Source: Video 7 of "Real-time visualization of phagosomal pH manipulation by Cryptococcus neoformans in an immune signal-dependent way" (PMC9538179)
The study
The authors label yeasts with a pH-sensitive dye, add them to human macrophages and film them live, to follow the pH of the compartment (phagosome) that holds a yeast after uptake. They compare Cryptococcus neoformans, Saccharomyces cerevisiae and a Candida albicans mutant, in macrophages of different activation states.

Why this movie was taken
It is the C. albicans example, used as a comparison. The yeast is the cph1/cph1 efg1/efg1 double mutant, which cannot form hyphae, coated with human serum before being added. The host cells are THP-1 monocytes differentiated into macrophages with PMA; the activation state in this movie is not stated. Red is calcofluor white, recoloured, marking the yeast. Green is pHrodo Green, attached to the yeast surface before filming: non-fluorescent at neutral pH, brighter as pH falls towards 4. Grey is the transmitted-light image. Single panel, 40x objective, one frame every 3 min; the printed number is minutes (0 to 177). Scale bar 10 µm (from the matching figure).

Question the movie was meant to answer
Does the pHrodo signal on the yeast change during its encounter with a macrophage, and if so when and where?

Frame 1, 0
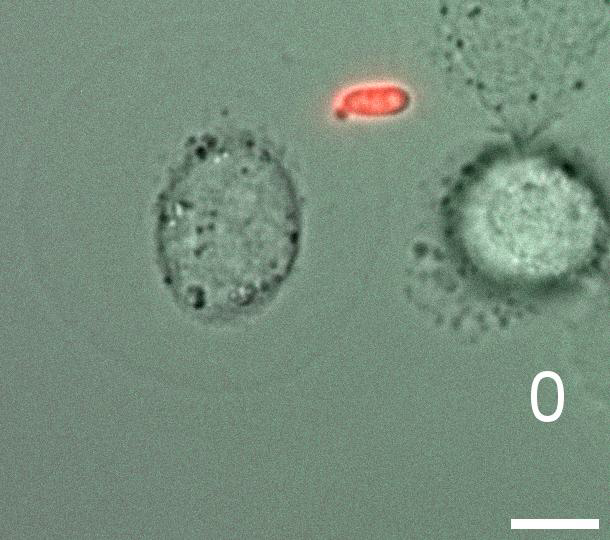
The system is an encounter between phagocyte and fungus. Human macrophages normally recognise serum-coated yeast, probably here through complement and Fc receptors as well as receptors for wall sugars. Actin then drives the membrane around the particle and seals it into a phagosome. In macrophages generally, that compartment fuses with endosomes and lysosomes while V-ATPase pumps protons in, so its pH falls. The pHrodo on the yeast wall should therefore brighten only once its immediate surroundings become acidic, while calcofluor marks wall chitin and locates the yeast throughout. Because this mutant cannot form hyphae, it should not stretch or pierce the phagosome as wild-type Candida can, which leaves the host's acidification easier to read.

At time 0 the yeast is still extracellular. The elongated cell, about 8 µm long, lies in the medium between macrophages, touching none of their visible bodies. It carries strong calcofluor but no evident pHrodo signal, as expected near neutral pH; the diffuse tint also covers cell-free areas, so it does not report acid. The nearest macrophages differ in shape: one is oval, with granules or vesicles mostly at its margin, one is rounded and thick, and one is flattened and granular. Thin lamellae could reach beyond these outlines, so membrane contact cannot be fully excluded.

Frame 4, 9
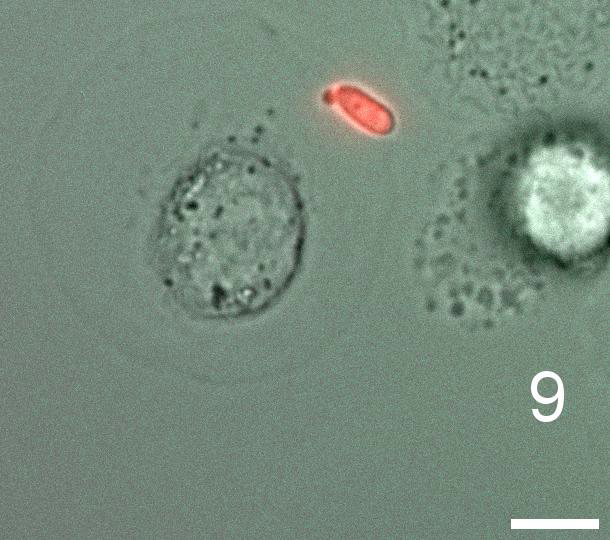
The yeast is still outside any acidic compartment, while the macrophages around it are rearranging. It swings round by roughly 45° in the first 3 min, then holds nearly the same angle and place, with no pHrodo signal. A thin membrane may have caught and turned it, but drift followed by settling would look the same. The small, weakly stained knob at one pole turns with it and is probably a young bud with little labelled wall.

The oval macrophage is larger than it first seemed. A faint, wide arc probably marks the edge of a thin lamella, and by 9 min granules lie beyond the thick body on the yeast's side. The oval is therefore probably only the thick cell centre, and the yeast may already be near or on this lamella, so the earlier placement "between macrophages" is less secure.

The rounded macrophage draws its thick body about 5 µm away from the yeast, leaving flat, vesicle-rich cytoplasm behind, probably through actomyosin contraction. Nothing shows it responding to the yeast.

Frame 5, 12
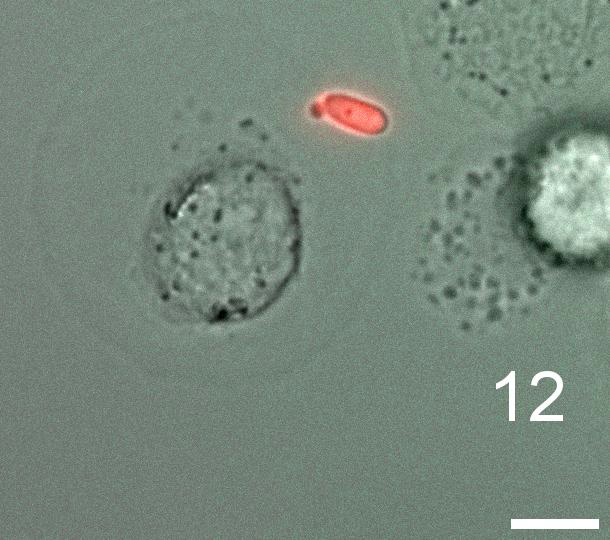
The yeast is still in neutral surroundings, but it is moving again. Its budded pole swings about 2 µm toward the oval macrophage, while the opposite pole moves well under 1 µm, turning the cell by roughly 15°. A pull at one end would produce this uneven movement, so the macrophage's thin lamella may have gripped the bud end, with actin flow drawing it inward. Drift or pivoting about a contact at the other pole remains possible, and no membrane is visible around the yeast. Without a pHrodo signal, there is no evidence of an acidifying phagosome.

Granules in the oval macrophage's thin border have rearranged without streaming toward the yeast, consistent with ordinary vesicle traffic. The rounded macrophage's thick body withdraws about another 2 µm, close to its earlier average pace, so its contraction is continuing. Its vesicles look more distinct in the cytoplasm left behind, perhaps because that layer is flattening, though a small focus change could do the same.

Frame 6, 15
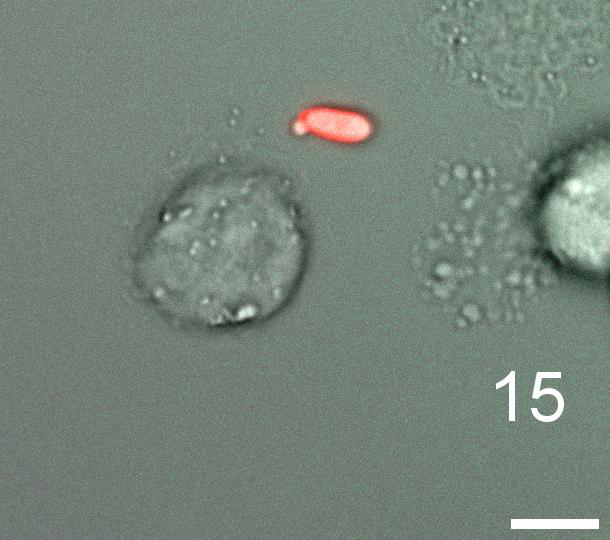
The yeast is now being carried bodily toward the oval macrophage. Its centre advances about 2–2.5 µm in 3 min and its budded pole slightly more, still leading, which brings the bud to roughly 6 µm from the thick cell body. Neighbouring granules do not share this shift, so the yeast itself has moved. Travel in the same direction as the earlier swing, bud first, strengthens the idea that a thin lamella has gripped that end and retrograde actin flow is hauling the cargo inward. No membrane is visible, so drift is not excluded.

The yeast looks paler, but this is transmitted light; no distinct pHrodo signal appears, so its surroundings are still not detectably acidic.

Granules in all the macrophages flip from dark to bright, which indicates a focus shift rather than vesicle maturation. The bud's brightness has the same origin: its calcofluor does not rise, and remains weaker than the mother's. The rounded macrophage's thick body withdraws about another 2 µm.

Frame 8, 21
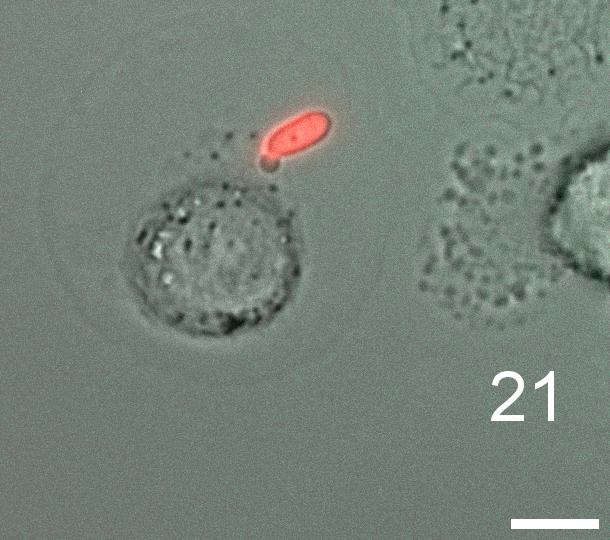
The oval macrophage is probably reeling the yeast in along its thin lamella. The yeast advances steadily, about 2–2.5 µm every 3 min, while turning roughly 40° so that its bud points at the thick cell body and ends about 2 µm from it. That body pulls back slightly on this side, so the macrophage is not simply advancing onto its prey. The faint wide arc is visible again and, if it is the lamella's edge, the yeast already lies within it. Sustained, bud-first travel fits retrograde actin flow acting on a bound end and makes random drift less likely, although no enclosing membrane can be seen.

No pHrodo signal has appeared, so transport is preceding any detectable acidification.

The yeast is growing as it is carried: the bud is now more than 2 µm across, from about 1.5 µm at the start, although focus blurs its edge. Its calcofluor weakens at the same time, as expected if new wall is being added after labelling and dilutes the dye. New wall should then carry little pHrodo too, leaving the mother's wall as the more reliable pH reporter.

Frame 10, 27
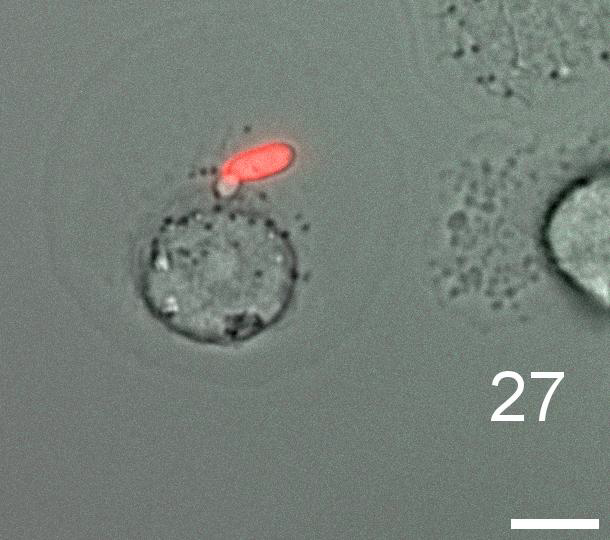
The yeast keeps travelling inward across the oval macrophage, at slightly under 1 µm per minute, a little faster than before. It covers about 5.5 µm in 6 min, turning only 10–15° while its bud still leads. The macrophage's thick body draws back on this side by roughly 3 µm and rounds up, so the gap to the bud remains about 1–2 µm. Cargo and cell centre are therefore retracting in the same direction, as they would if actomyosin contraction were adding to retrograde flow.

Granules now lie beside the bud and also beyond the yeast's outer side, strengthening the case that the yeast is on or inside the thin cytoplasm. One granule, probably the same throughout, barely moves as the yeast passes, so drift of the whole field cannot explain the transport.

Whether a phagosome has sealed cannot be judged without a visible membrane. pHrodo remains undetectable: the yeast is either still surface-bound or in a compartment not yet detectably acidic.

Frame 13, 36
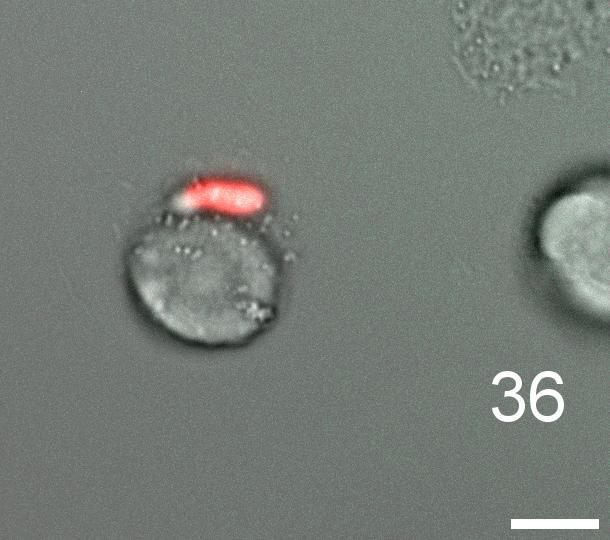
The oval macrophage has probably brought the yeast to the edge of its thick cell body, where transport changes from bud-first to side-on. The yeast travels about 5–6 µm in 9 min, slower overall than before, and rotates roughly 25–30° until its flank lies along the body within about 1 µm. The body moves only 1–2 µm, mostly sideways, so the cargo is catching up with it. This turn weakens the idea of a grip at the bud alone: the mother wall may also be bound, the yeast may be turning inside a compartment, or the stiffer cell centre may be deflecting it. Granules now line the interface and reach the yeast's outline, but fusion with a phagosome is not visible.

pHrodo remains undetectable; the yeast's pale centre coincides with a focus shift. Arrival near the cell centre therefore precedes detectable acidification.

The rounded macrophage's flat, vesicle-rich cytoplasm already fades by 33 min, before the focus shift, so it is probably being withdrawn.

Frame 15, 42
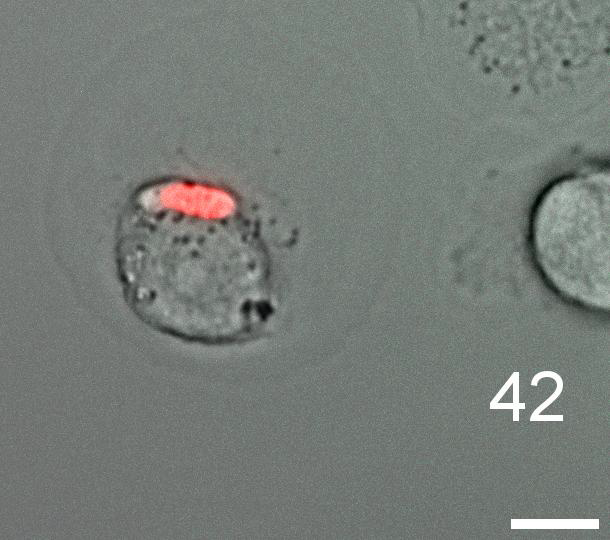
The oval macrophage has probably taken the yeast into its thick cell body. At 36 min the two had separate outlines; by 42 min one dark contour runs from the body around the bud and over the yeast's outer flank, and the narrow gap has closed. Cytoplasm may have swollen around a yeast already enclosed in the lamella, or the membrane may only now be wrapping it; a yeast overlapping the cell, sharpened by refocusing, could look similar.

The yeast still travels, about 3 µm in 6 min against 1 µm for the body, now sliding bud-first along the cell's edge. Dark granules crowd its inner flank, probably lysosomes or other vesicles, but no fusion is visible. pHrodo remains undetectable, so apparent incorporation precedes measurable acidification.

A nearly complete faint ring, roughly 35–40 µm wide, supports the broad lamella. Vesicles reappear beside the rounded macrophage, so its flat cytoplasm was not fully withdrawn, as I suggested.

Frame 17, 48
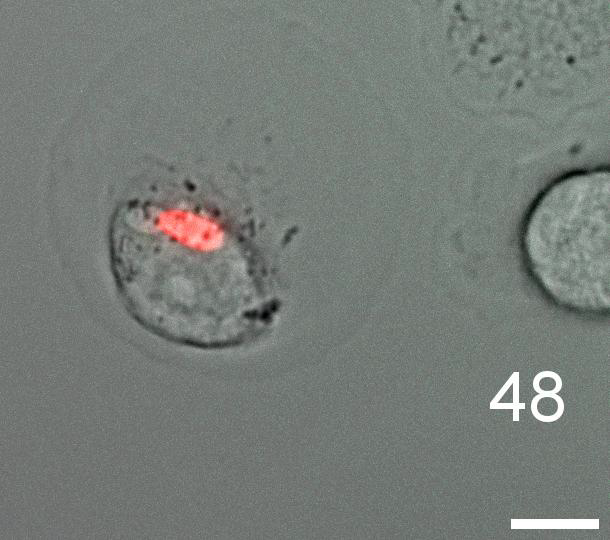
The oval macrophage is drawing the yeast from its margin deeper into the cell, which strengthens the case for uptake. The yeast moves inward by about 3.5 µm at a fairly steady rate, turning 10–15°, while the far edge of the body shifts under 1 µm. The gap to the pale, probably nuclear, central structure shortens by about 2 µm. At 45 min a strip of cytoplasm separates the yeast's outer flank from the cell contour. By 48 min that contour has given way to thin, granular cytoplasm, as if the margin is flattening behind the cargo. Dynein pulling a sealed phagosome along microtubules could drive this inward step, though continued actomyosin contraction, or a yeast lying above the cell, would also fit.

Granules thin out on the inner flank and appear along the outer one, so the crowding at 42 min was not stable docking; refocusing may contribute. pHrodo remains undetectable, so deeper placement still precedes measurable acidification.

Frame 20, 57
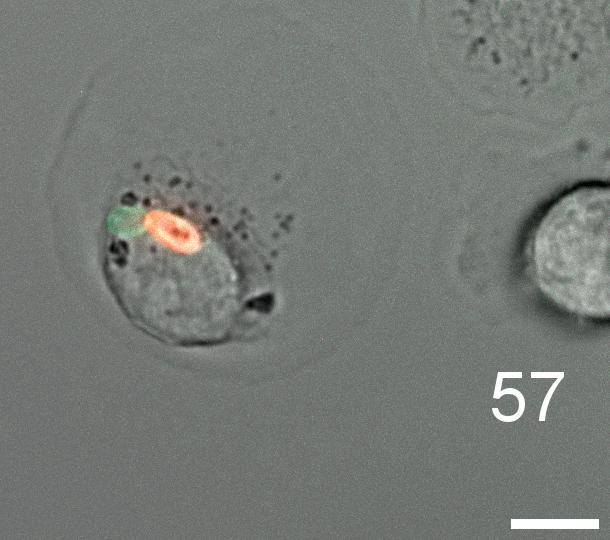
The yeast is now inside a sealed, acidifying phagosome. A faint pHrodo rise at 51 min becomes clear on both mother and bud by 54 and nearly doubles on each by 57. An open cup would lose protons to the medium, so this is the best evidence yet for closure. V-ATPase, supplied by endosome or lysosome fusion, is probably driving the fall in pH. Acidification becomes clear about 12 min after apparent incorporation, but intensity alone gives no pH value.

The bud looks labelled first only because it has little calcofluor to compete with; mother and bud brighten in step, as expected if they share one compartment. The bud does carry pHrodo, or sits in shed dye, contrary to my expectation. It has also kept enlarging, to roughly 4–4.5 µm long.

Large vesicle clusters now flank the bud and could be fusion partners, but no merging is seen. The yeast shifts only about 2 µm, roughly with the cell body, so long-range transport is slowing as maturation becomes visible. The rounded macrophage bulges transiently at 54 min without approaching.

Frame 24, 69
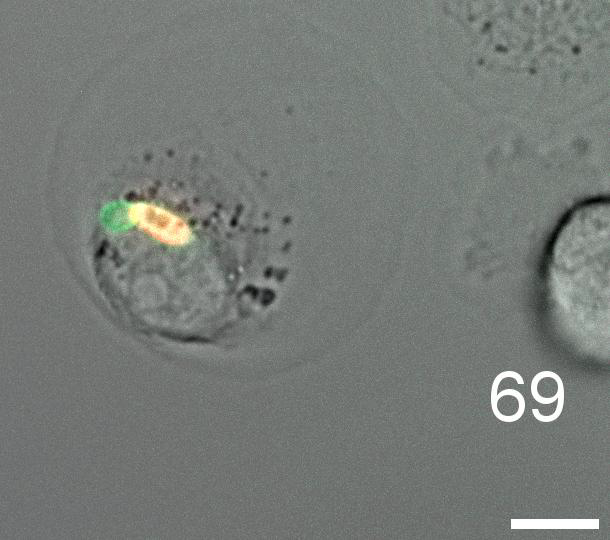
The phagosome keeps acidifying around both mother and bud. pHrodo climbs fastest up to about 63 min and then more gradually to 69, roughly doubling on each since 57, with no plateau yet. Net proton pumping by V-ATPase probably still exceeds leak, perhaps because fusion adds pumps, with the difference narrowing; brightness gives no pH value. The two signals rise together throughout, supporting one shared compartment. Calcofluor weakens as pHrodo rises, which makes the mother's change look larger in the overlay, but pHrodo itself increases.

The bud stays near 4.5 µm long, so the enlargement seen earlier is no longer evident. The yeast shifts only 1–2 µm, largely with the cell body, so the phagosome appears held in place near the nucleus. The large vesicle clusters beside the bud rearrange as pHrodo rises, and the inner one forms a ring at 63 min before looking granular again; fusion is possible, but refocusing could look the same and no merging is visible.

The rounded macrophage bulges smoothly at 66 min, with an inner contour left behind, and recovers by 69. This resembles blebbing, in which membrane lifts off the actin cortex, and has no visible link to the yeast.

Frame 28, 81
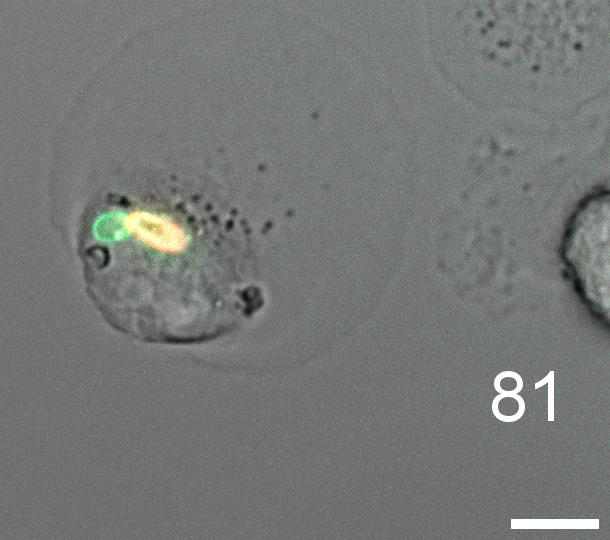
The phagosome remains acidic around both mother and bud. pHrodo strengthens modestly on the bud, and the mother's wall looks more uniformly labelled by 75 min; afterwards the signal mainly sharpens, so further acidification is unclear. By 78–81 min the bud carries a distinct pHrodo rim, which favours dye on its wall, or in a thin fluid layer fitted closely around it, over a diffuse cloud; sharper focus probably helps reveal it. Faint pHrodo specks beside the mother could be shed dye leaving in small vesicles, although stray light is possible.

The yeast moves only about 1 µm, with the cell body, so the phagosome still appears held in place. Granules beside the bud give way to a ring-shaped structure about 2–3 µm across, while those at the far margin gather into one compact cluster. Vesicle fusion or clustering could produce these changes, but neither is seen joining the phagosome.

The rounded macrophage's near edge withdraws about 2 µm and becomes less smooth, while vesicles persist in its flat cytoplasm, again without a visible response to the yeast.

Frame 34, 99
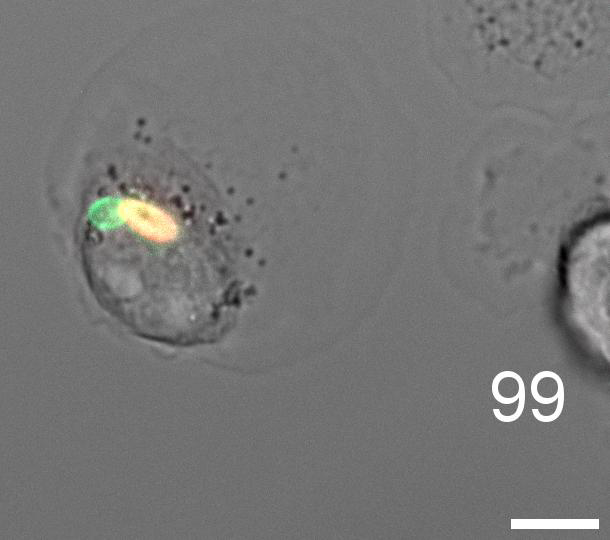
The phagosome holds its acid state rather than acidifying further in any clear way. pHrodo stays strong on mother and bud throughout these 18 min, with only small fluctuations. V-ATPase pumping is probably now balanced by proton leak, although the dye could also be near the top of its range. In mouse macrophages, phagosomes holding a mutant of this yeast-locked type stayed acidic for 4 h (PMC6134096). The bud neither grows visibly nor elongates, as expected of a mutant that cannot form hyphae, but this does not show that the yeast is dead.

At 96 min a thin, faint pHrodo-positive streak extends from the mother's outer flank near the bud neck, and it is gone by 99. A tubule or vesicle carrying shed dye away is possible.

The macrophage is remodelling around its cargo. Its thick body narrows on the side far from the bud, while granular cytoplasm extends beyond the yeast's outer flank, so the yeast looks more fully embedded. The phagosome shifts about 1.5 µm that way, a reshaping of the cell more than directed transport. The far-margin granule cluster loosens, regathers at 93 min and loosens again, so it is a reversible grouping. The ring-shaped structure beside the bud persists until 96 min and is smaller or out of focus at 99, with no fusion seen.

The rounded macrophage's body slides about 3 µm along its own flat, vesicle-bearing lamella, not toward the yeast.

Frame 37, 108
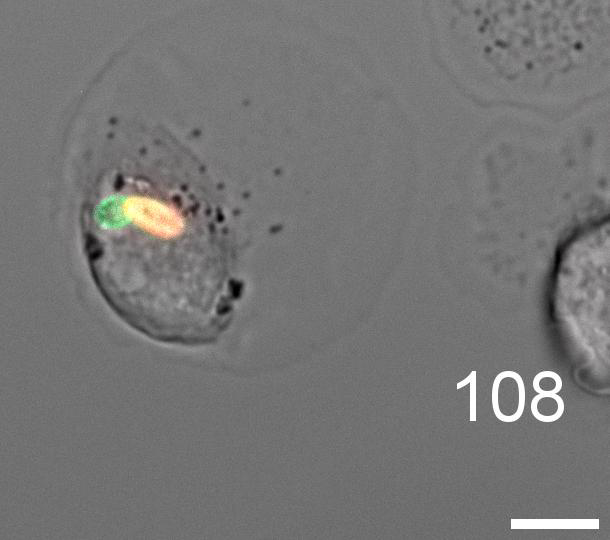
The phagosome keeps its acidic state while the macrophage regroups vesicles around it. pHrodo stays strong on mother and bud, with changes no larger than frame-to-frame variation, so pumping and leak probably remain balanced, unless the dye is near the top of its range. The yeast shifts under 1 µm and its bud neither enlarges nor elongates.

Granules gather into compact, dark clumps on the bud's outer flank, at the cell margin on its inner side, where the ring-shaped structure lay, and again at the far margin. Transport along microtubules followed by tethering or fusion could produce this. A focus change may darken the clumps, but isolated granules stay distinct. None is seen merging with the phagosome.

The lamella's edge on the bud's side withdraws steadily by about 2 µm while the opposite edge holds, probably through local actomyosin contraction.

The rounded macrophage's near edge returns about 1 µm, and at 108 min it shows a small rounded protrusion resembling a bleb, with no visible link to the yeast.

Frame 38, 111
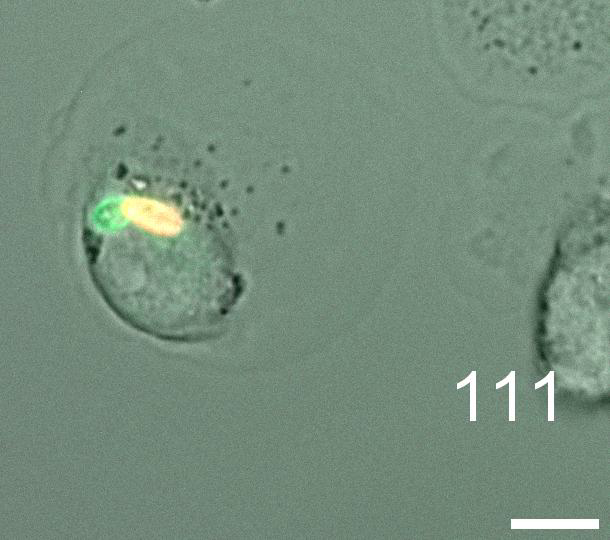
The phagosome shows no demonstrable further acidification. The pHrodo channel rises across the whole field, including cell-free areas, so this is a change in illumination or display rather than pH. The faint glow now seen in the host's thick body also appears in the rounded macrophage, where no yeast is visible, so autofluorescence is more likely than dye leaking from the phagosome. The yeast moves less than 0.5 µm and its bud does not enlarge, so the compartment still appears held in place.

The host's lamella probably re-extends on the bud's side: a faint new edge lies about 2–3 µm beyond the former one, reversing the recent withdrawal. Local actin polymerisation could drive this. The clumps beside the bud and at the far margin persist, supporting real vesicle grouping, again without visible fusion.

The rounded macrophage's small protrusion is gone, as expected if a bleb has been retracted by a rebuilt cortex. Its near edge advances about 1–1.5 µm as its upper shoulder gives way to granular cytoplasm, a change of shape rather than a clear approach to the yeast.

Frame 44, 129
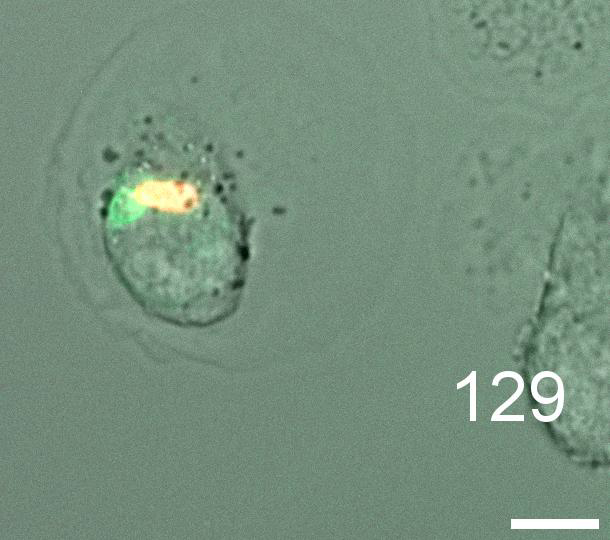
The macrophage is reshaping while its phagosome stays acidic. pHrodo remains strong on mother and bud but drifts down by about a tenth, under a steady field-wide haze. Bleaching, dye loss or focus could explain so small a decline as well as a slight rise in pH, and nothing suggests that the compartment has opened. The yeast shifts about 3 µm and turns roughly 15°, mostly alongside the cell body, whose bud-side margin draws in about 2 µm, so cortical contraction probably moves cell and cargo together.

From 120 min, a dark spot about 1 µm wide lies over the mother's pole opposite the bud; by 129 it has a smaller neighbour. Since calcofluor persists there, host granules lying over the phagosome are likeliest, but a change within the yeast is possible, and overlap does not show fusion. The far-margin cluster spreads along the cortex, again showing reversible grouping. The bud's pHrodo rim gives way to patchier signal, probably from focus, as the bud shows no clear growth.

The rounded macrophage blebs transiently at 114 and 120–126 min, then extends about 6–7 µm away from its vesicle-rich lamella. Cortical pressure and cytoplasmic flow may drive this extension, which is not directed toward the yeast.

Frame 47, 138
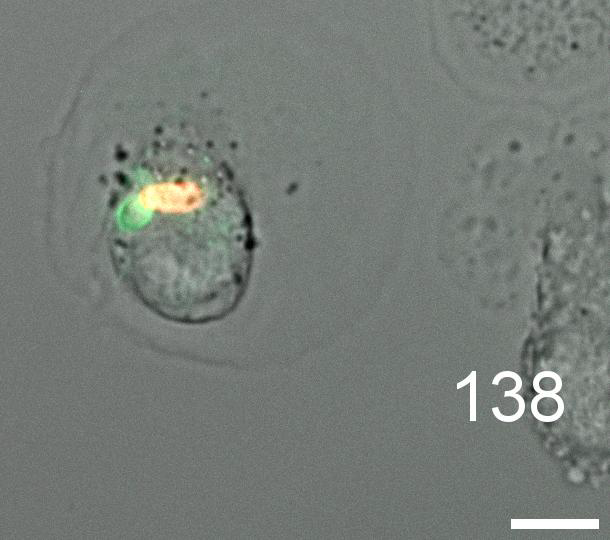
The phagosome stays acidic. pHrodo remains strong on mother and bud, even at 138 min when the haze over the whole field drops, so that haze was never a pH signal. From 135 min a small, faint pHrodo-positive patch is distinct beside the bud neck, on the yeast's outer flank. It could be shed dye in an adjoining vesicle or in an acidic pocket of the phagosome, though refocusing may have revealed it.

The host's smooth contour arches beyond this flank by 132–135 min, supporting enclosure, then looks granular again. Yeast and cell body shift together by about 1 µm or less, while granules regroup beside the bud and at the far cortex. The mother's two dark spots keep their positions on it throughout, so I now think they are fixed to the phagosome or inside the yeast rather than freely moving granules above it. The bud shows no clear growth.

The rounded macrophage's smooth margin becomes rough, with small blebs by 138 min, probably from local cortical contraction, without approaching the yeast.

